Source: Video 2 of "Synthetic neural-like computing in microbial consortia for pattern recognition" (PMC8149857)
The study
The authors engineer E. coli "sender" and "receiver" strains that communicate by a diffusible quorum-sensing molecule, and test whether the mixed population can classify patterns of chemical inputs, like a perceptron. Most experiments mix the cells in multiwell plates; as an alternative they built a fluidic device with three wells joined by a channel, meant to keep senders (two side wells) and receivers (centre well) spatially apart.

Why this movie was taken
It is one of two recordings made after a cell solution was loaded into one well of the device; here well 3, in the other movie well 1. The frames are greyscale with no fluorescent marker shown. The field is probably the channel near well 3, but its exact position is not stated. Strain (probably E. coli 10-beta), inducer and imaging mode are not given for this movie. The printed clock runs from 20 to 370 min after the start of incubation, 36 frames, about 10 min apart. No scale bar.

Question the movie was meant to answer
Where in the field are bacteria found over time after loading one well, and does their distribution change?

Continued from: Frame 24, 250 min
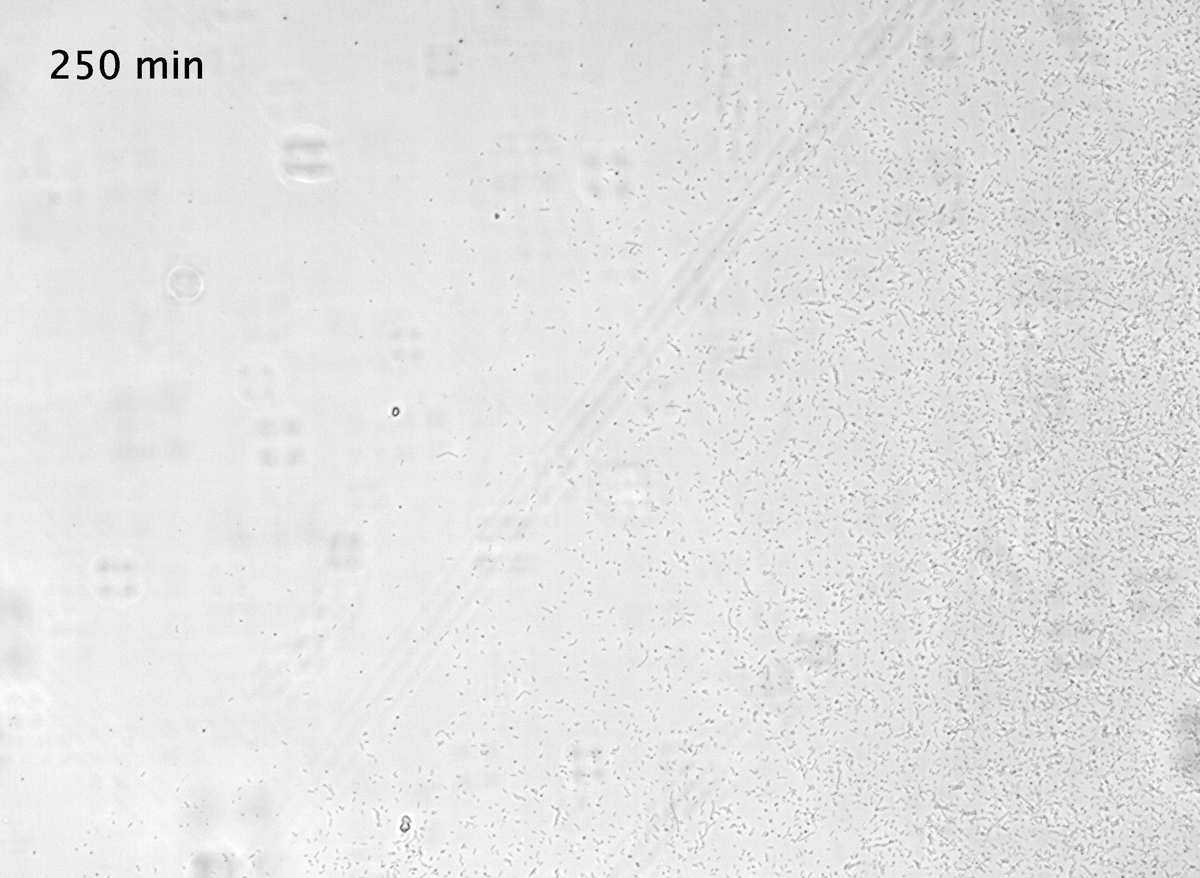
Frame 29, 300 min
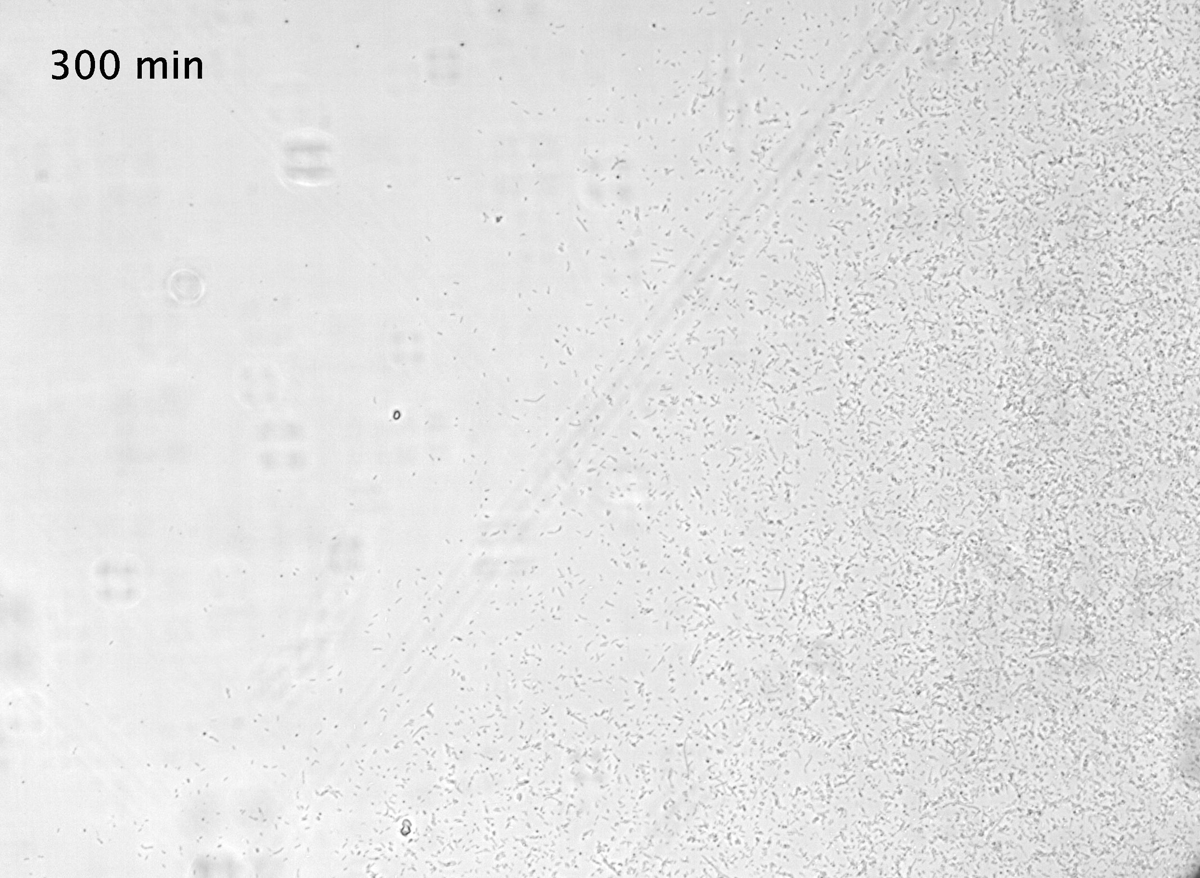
The bacteria keep packing more tightly where they are crowded, while their outward spread slows and then stops. With the device landmarks almost still, the inner region fills progressively through the 50 min, with no single jump. The gain looks well short of the fourfold expected from 25-min doublings, so nutrients or oxygen may be becoming limiting, though overlapping or out-of-focus cells would hide much of it.

Beyond the diagonal mark, rods increase along its whole length until about 280 min, then level off or fall slightly by 300 min. They remain most numerous at the upper end and sparser toward the middle. The farthest stretch is still nearly bare. An unpropelled *E. coli* typically diffuses only tens of micrometres in 50 min, perhaps ten to twenty cell lengths, so Brownian scatter plus division could account for much of this smaller advance.

The leading long chain can no longer be identified with confidence, and no steady outward transport is evident. The drift favoured at 240–250 min was therefore probably brief. The gradient remains steep, and separation, though eroded, is no longer visibly being lost.

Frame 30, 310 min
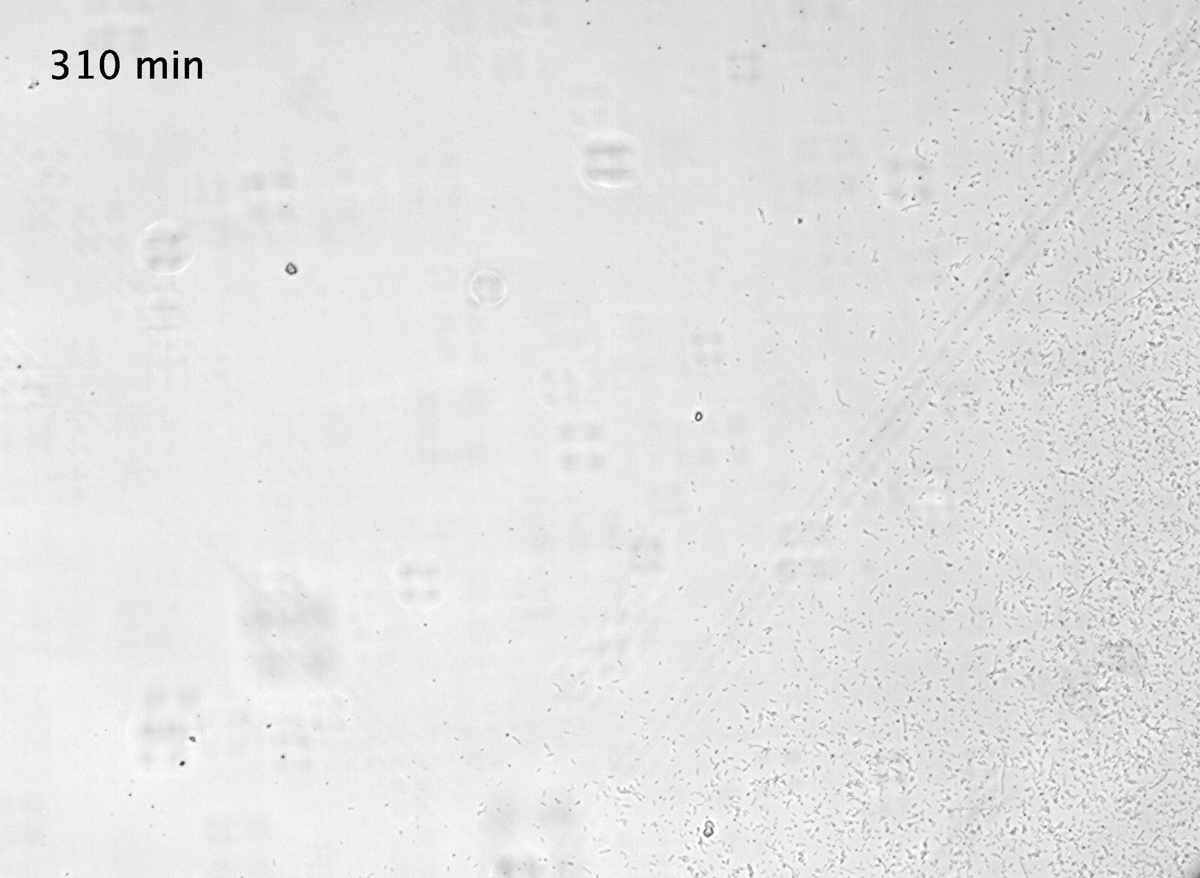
The bacterial population has not retreated or thinned. The field shifted along the device for a third time, carrying the ring-like bodies and diagonal mark with it, so much of the dense inner crowd is now out of view. Measured against those marks, the margin stays essentially where it was at 300 min: rods still thicken toward the upper and lower ends of the diagonal, with its middle thinly populated. One 10-min step shows no clear growth or advance, as expected if spread depends on slow division and Brownian scatter.

The newly exposed stretch holds only a few faint dots and rod-like specks, plus compact dark bodies that are probably debris. The outermost rods near the lower margin therefore appear to mark close to the real limit of the visible population, rather than the near edge of a larger one. After more than five hours, separation here is blurred locally but still holds farther along the device, although cells outside the focal plane could be missed.

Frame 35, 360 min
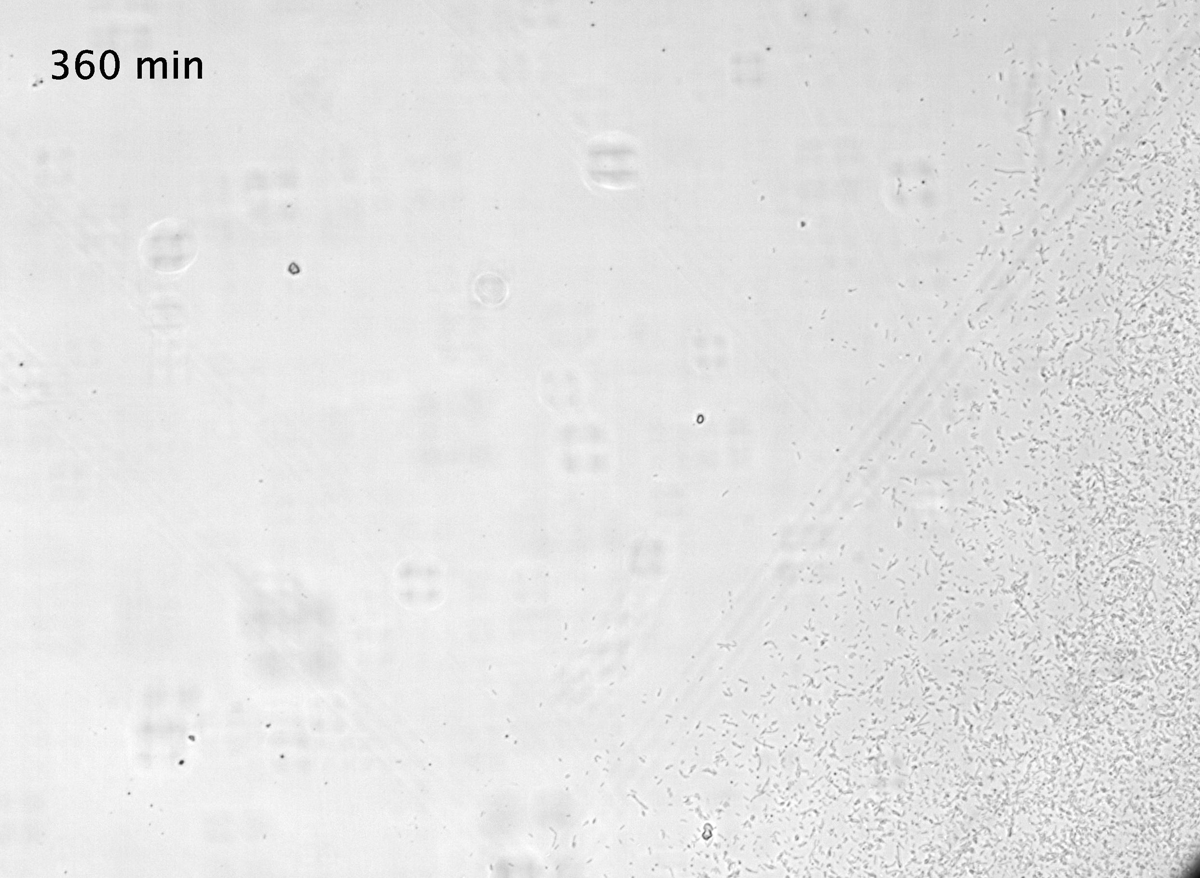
The bacteria keep packing more tightly on the crowded side, but the population's outer edge is now thinning. With the device landmarks almost fixed, visible rods beyond the diagonal mark fall by about half from 310 to 360 min, along its whole length and most completely near its middle, and the strip just inside it becomes sparser. The change is gradual and clearest from about 340 min. Meanwhile the inner cells merge into a nearly continuous carpet with a sharper boundary, so the gradient steepens.

Division probably still adds cells inside, where rods, pairs and short chains persist, but neither growth nor Brownian scatter would readily empty the margin. The loss falls on short, loose rods: long chains along the edge do not decline and if anything become more common, and one near the paired ring-like body keeps its place from 320 min. Those chains and the fixed debris stay sharp, so simple defocus is unlikely. Cells attached to the surface probably stay while loose ones are carried back by a weak return current, swim away or leave the focal plane; no tracked cell shows which. The dark patch in the corner stays with the view when the device shifts, so it is optical and not an air–liquid interface. The erosion of separation was therefore partly reversible, and the far stretch remains nearly bare.

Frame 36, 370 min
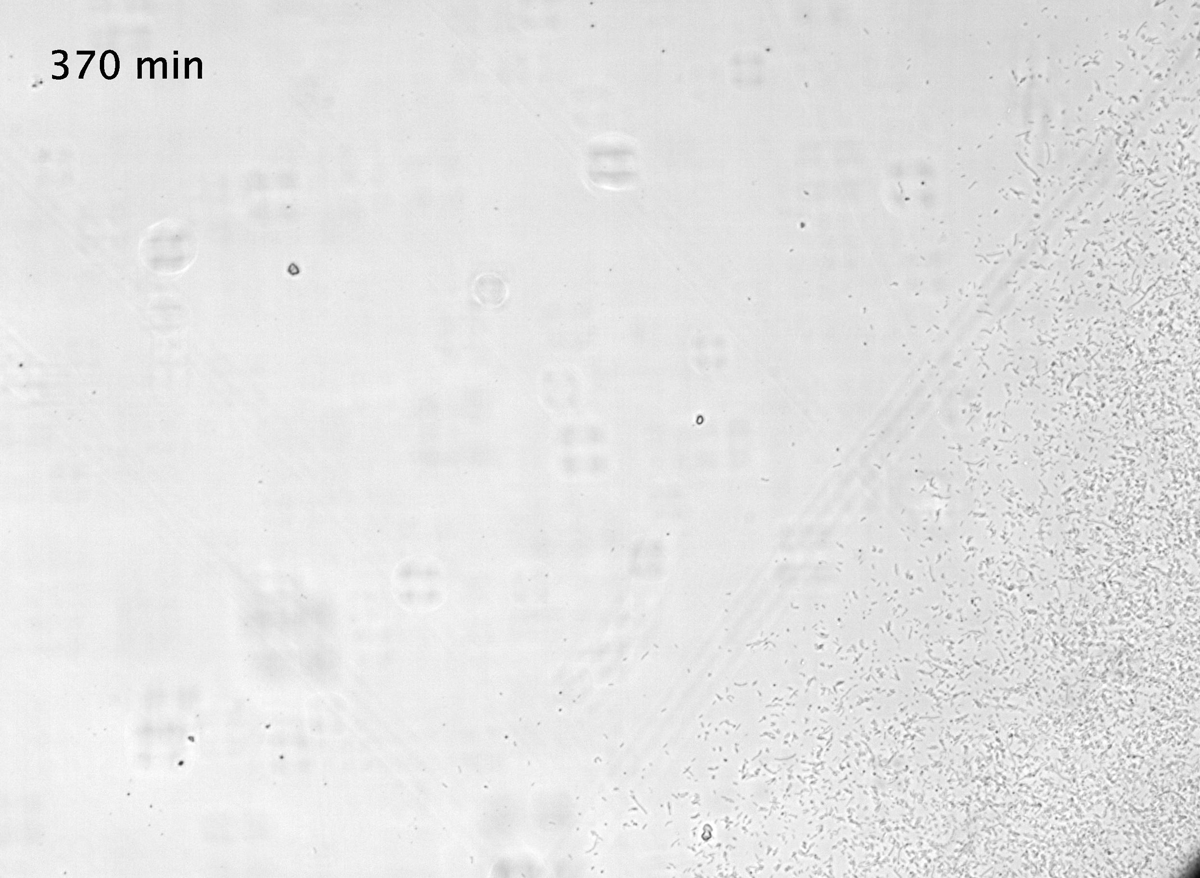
The bacteria change little in this step: the crowded interior stays densely packed, and only a few more cells disappear beyond the diagonal mark, chiefly near its middle. The strip just inside the mark holds its numbers, so the withdrawal is at most continuing slowly. Several long chains at the edge remain nearly in place, probably attached, whereas most short rods cannot be matched across 10 min and are still being moved. This step alone cannot show whether a weak return current, swimming or Brownian motion moves them.

Rods and short chains persist, consistent with division, but 10 min is too brief to measure growth. Over the whole movie, the population thickened mainly where it began, spread outward between about 200 and 280 min, and then partly withdrew, leaving the far stretch almost bare. For the device, this suggests cells can stay localised for six hours, though imperfectly; whether signal crosses that gap is not tested here.

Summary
The full system relies on a small quorum-sensing molecule diffusing between wells while bacteria remain near their origin. Here only the cells are visible, unstained and probably *E. coli* 10-beta. At 20 min they were sparse dots and short rods, concentrated on one side. By about 50–70 min they were longer, consistent with leaving lag phase, although settling or focus may contribute. Rods, pairs and chains then filled the crowded side through 160 min without building compact microcolonies. The crowd gained proportionally more than the margin, so division was probably joined by arrival from the well, or margin cells lost their daughters.

From about 200 to 280 min the margin spread past the diagonal device mark, faster than division allows up to 250 min. Several long chains moved outward together at 230–250 min, suggesting weak drift added to Brownian scatter. Spread then stopped, and from about 340 to 370 min the margin lost loose rods while the interior kept packing. The field shifted at 170, 250 and 310 min, so I judged position by device marks. The far stretch stayed almost bare.

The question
Bacteria were found mainly on the side where they began, probably facing well 3, with density falling away from it. Their distribution did change: the crowd filled by 160 min, the margin lay beyond the diagonal mark at 240 and 300 min, and it had partly withdrawn at 370 min. The stretch beyond was nearly bare throughout.

The movie answers the question partly. The frames at 20, 160, 240, 300 and 370 min show the redistribution clearly, but field position and scale are not given, the view moved, and one focal plane misses other depths. It supports imperfect localisation near this margin, not absence of cells from other wells or successful signalling.

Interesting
1. Visible rods beyond the diagonal mark fell by half from 310 to 360 min while the interior grew denser. Long chains at the edge did not decline and some held their place, so the loss falls on loose cells and simple defocus is unlikely. The withdrawal is fairly certain; its cause is not. Return flow, swimming or loose cells leaving the focal plane could explain it. Tracer beads, non-motile cells and z-stacks would separate these.

2. Long or bent chains coexist with short rods, and some stay in place and lengthen over tens of minutes. Delayed daughter separation is likely, but undivided filaments are possible. If this is 10-beta, a DH10B derivative, its *recA1* background makes the classical RecA-dependent SOS response an unlikely cause. In other work, *E. coli* attached to plastic doubled less than half as fast as in bulk medium (PMC4604555). Membrane and DNA stains with faster imaging would test septation.

3. Rods at the spreading edge look shorter from about 220 min, and lengthen again by 370 min. Limiting nutrients could shorten cells, but so could sorting: short, loose cells may reach the edge first and leave it first, while attached chains remain. Confidence is low because focus and overlap matter. Tracking single cells at the edge, with and without fresh medium, would test it.

